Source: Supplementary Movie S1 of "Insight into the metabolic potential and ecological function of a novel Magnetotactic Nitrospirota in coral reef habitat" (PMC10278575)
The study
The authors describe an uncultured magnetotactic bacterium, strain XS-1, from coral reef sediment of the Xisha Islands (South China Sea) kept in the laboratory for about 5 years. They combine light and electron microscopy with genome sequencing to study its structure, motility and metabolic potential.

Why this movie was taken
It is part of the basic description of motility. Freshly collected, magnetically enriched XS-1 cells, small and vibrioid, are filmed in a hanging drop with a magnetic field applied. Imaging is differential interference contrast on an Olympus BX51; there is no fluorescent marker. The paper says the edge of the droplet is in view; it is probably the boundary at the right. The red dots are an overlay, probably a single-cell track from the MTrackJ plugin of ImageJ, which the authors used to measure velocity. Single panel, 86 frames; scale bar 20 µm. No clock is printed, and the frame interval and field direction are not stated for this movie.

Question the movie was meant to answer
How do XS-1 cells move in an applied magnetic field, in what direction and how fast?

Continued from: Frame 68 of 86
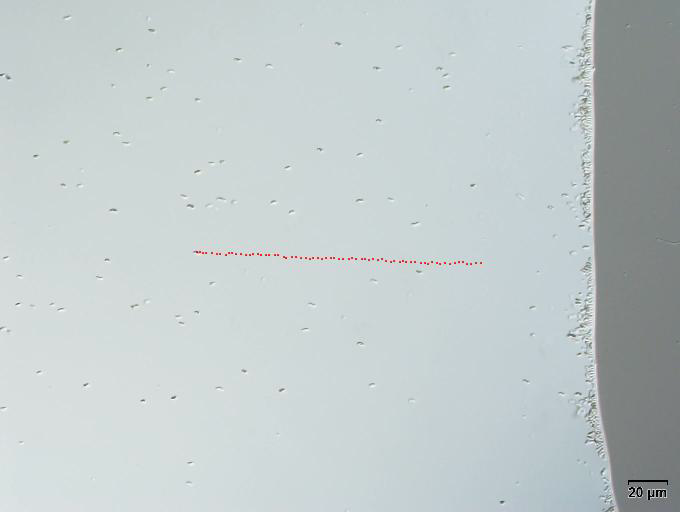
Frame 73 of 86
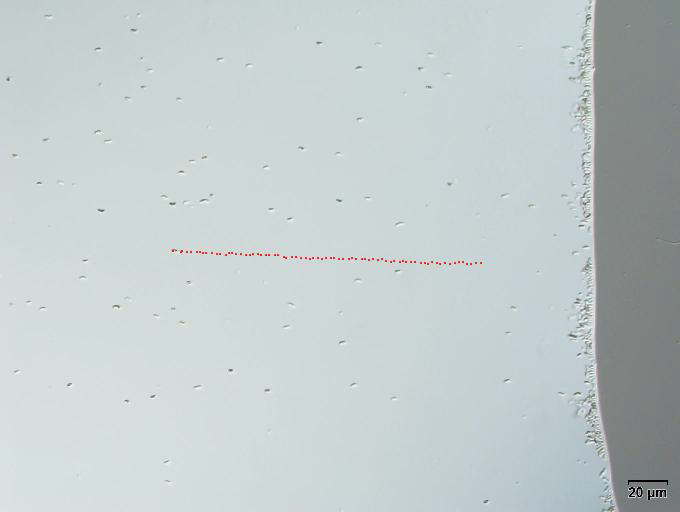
XS-1's swimmers hold the same inward course, driven by flagella along the magnetic axis. The tracked cell adds about 12 µm in five intervals, reaching roughly 154 µm in 72. Most others advance 8–12 µm, and the large dark cell again trails with about 6 µm. The lower mid-drop cell that restarted covers another 7 µm, so its recovery is lasting.

Two cells stay put. Near the edge, the pale cell that halted around frame 46 remains while swimmers on either side move about 9 µm away. In the lower drop, the cell that stopped around frame 57 stays fixed as two swimmers pass, each covering about 12 µm. Both had swum strongly before, so they are probably attached or have paused motors.

The two stalled cells above the track slip another 4 µm or so toward it, gaining little ground. Two faint, defocused cells, one near the edge and one below the track, slide about 3 µm in the opposite sense. That favours an effect differing with depth, such as flow or contact with opposite surfaces, over chance diffusion, though off-axis weak swimming remains possible. The edge band persists.

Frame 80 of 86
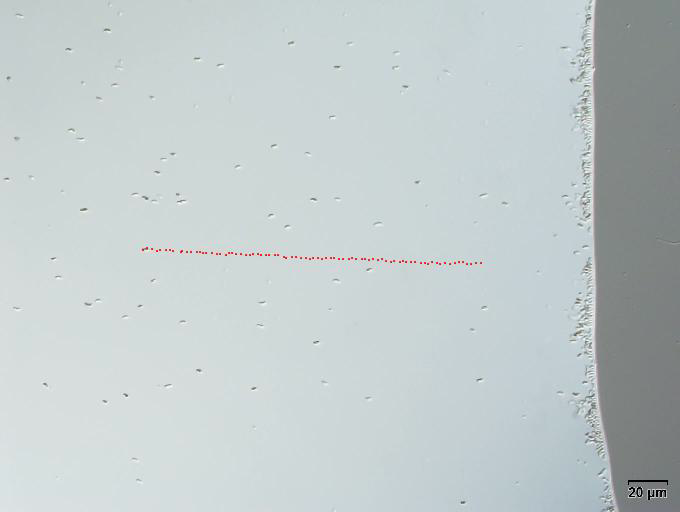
XS-1's run continues, but the edge band is now releasing few, if any, swimmers to sustain it. Cells just outside the fringe swim about 10–18 µm inward, while several fringe cells stay put. The nearly cell-free strip behind the swimmers roughly doubles, to almost 30 µm. The earlier departures therefore look like a limited set of free cells, with the rest held by attachment, polarity or an oxygen response.

The tracked cell adds about 15 µm in seven intervals, reaching roughly 172 µm at the same 2.2 µm per interval. In the cluster above its path, a trailing swimmer makes about 17 µm and overtakes a neighbour that makes 11 µm, and neither turns. A pair below the track advances together by about 14–15 µm, as similar thrust or hydrodynamic coupling would allow. Nearby, the fixed cell stays behind as other swimmers leave it.

The two weakly advancing cells slip another 3–4 µm toward the track, still compatible with local flow.

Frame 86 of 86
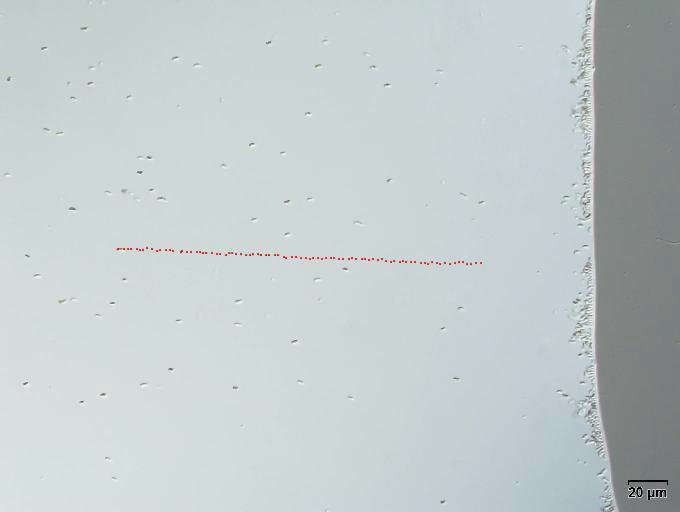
XS-1 ends the movie still swimming away from the drop edge, with flagellar thrust and magnetic heading both sustained. The tracked cell adds about 13 µm in six intervals, completing roughly 180–185 µm in 85 intervals at an average just over 2.1 µm per interval, with only about 7 µm of net sideways displacement. Most other swimmers cover 9–14 µm, while the large dark cell again makes only about 6 µm.

Above the track, one of the two stalled cells sets off again: after making little headway since about frame 45, it starts at about frame 82 and swims 8 µm in four intervals, normal cruising speed. Its sideways slide stops as forward motion returns, so the slide belongs to the stalled state. The other still slips 3–4 µm toward the track, and the fixed lower cell barely moves. Two nearby swimmers make about 12 µm each and converge sideways, through rolling, helical paths or coupled flow.

The edge band sends out no clear new swimmers, and the strip in front of it widens to about 40 µm, consistent with a limited supply of free cells. The movie shows sustained one-way swimming along the body axis, the persistent behaviour called polar magnetotaxis elsewhere, as opposed to axial magnetotaxis with frequent reversals (PMC7175107). Without the field direction and frame interval it cannot assign magnetic polarity or absolute speed.

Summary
XS-1 separates steering from propulsion. In related magnetotactic bacteria, a magnetite chain acts as a dipole on which the field exerts torque, while flagella supply thrust; neither structure is resolved here. At frame 1 most free cells already lie along one axis and many others are packed against the drop edge. By frame 6 the swimmers are moving inward along that axis, and this direction holds through frame 86 with no reversal seen. The tracked cell covers about 180–185 µm over 85 intervals, with only about 7 µm of net sideways displacement and no visible slowing.

Swimmers overtake slower cells throughout (frames 10–14, 38, 80). A minority stop, and several of these had been swimming normally: one in the lower mid-drop halts around frame 23 and restarts around frame 59, and one above the track stops near frame 45 and swims again from about frame 82. A dark cell far inside the drop stays pinned from frame 1 to 86 but keeps turning on the spot. Roughly two dozen free cells cross a line about 20 µm in from the edge, the last near frame 68; the packed layer remains, and by frames 80–86 the strip in front of it is nearly empty, about 40 µm wide.

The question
The movie answers this partly. It clearly shows that motile XS-1 cells swim one way, nearly straight along their body axes and away from the drop edge (frames 6–86, with the whole track visible at frame 86). Overtaking, and cells that stop and restart beside steady swimmers, support self-propulsion. Such persistent one-way swimming matches what is called polar magnetotaxis elsewhere; axial cells reverse often (PMC7175107).

The tracked cell averages just over 2.1 µm per frame interval and the typical swimmer about 2.0, but without that interval this cannot become µm/s. The field direction is not given, so the movie cannot assign north- or south-seeking polarity. With no field-off control, magnetic steering is a well-supported inference rather than something shown directly.

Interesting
Cruising speed is a lasting property of each cell. Among 52 cells swimming in both halves of the movie, the speed ranking is nearly the same in each half. One large dark cell averages about 1.3 µm per interval. Drag, flagellar output or surface contact could explain this. I am confident of the difference, unsure of its cause; imaging the size and flagella of tracked cells would test it.

Swimming can switch off and on without loss of alignment. Three cells stop and later resume (about frames 17–38, 23–59 and 45–82), and others stop without restarting before the end. Motor pauses or temporary surface attachment could cause this. Some stalled cells slide steadily across the common axis, and in one the slide ends when it swims again; faint, defocused cells slide the opposite way (frames 68–73). Depth-dependent flow or rolling along a surface is possible; my confidence in the cause is low. Tracer beads at several depths and a focus series would help. The pinned, turning cell suggests an active motor in a tethered body, though it might also be weakly magnetic.

The edge layer stays while loose cells leave at staggered times, so it may contain cells retained by attachment, opposite polarity or an oxygen response. I am confident of the retention, not of the cause. In the authors' second movie a cell runs about 36 µm out from an edge layer, lingers and returns, whereas no such return is visible here. Reversing the field, and separately replacing the surrounding air with nitrogen, would help separate these.

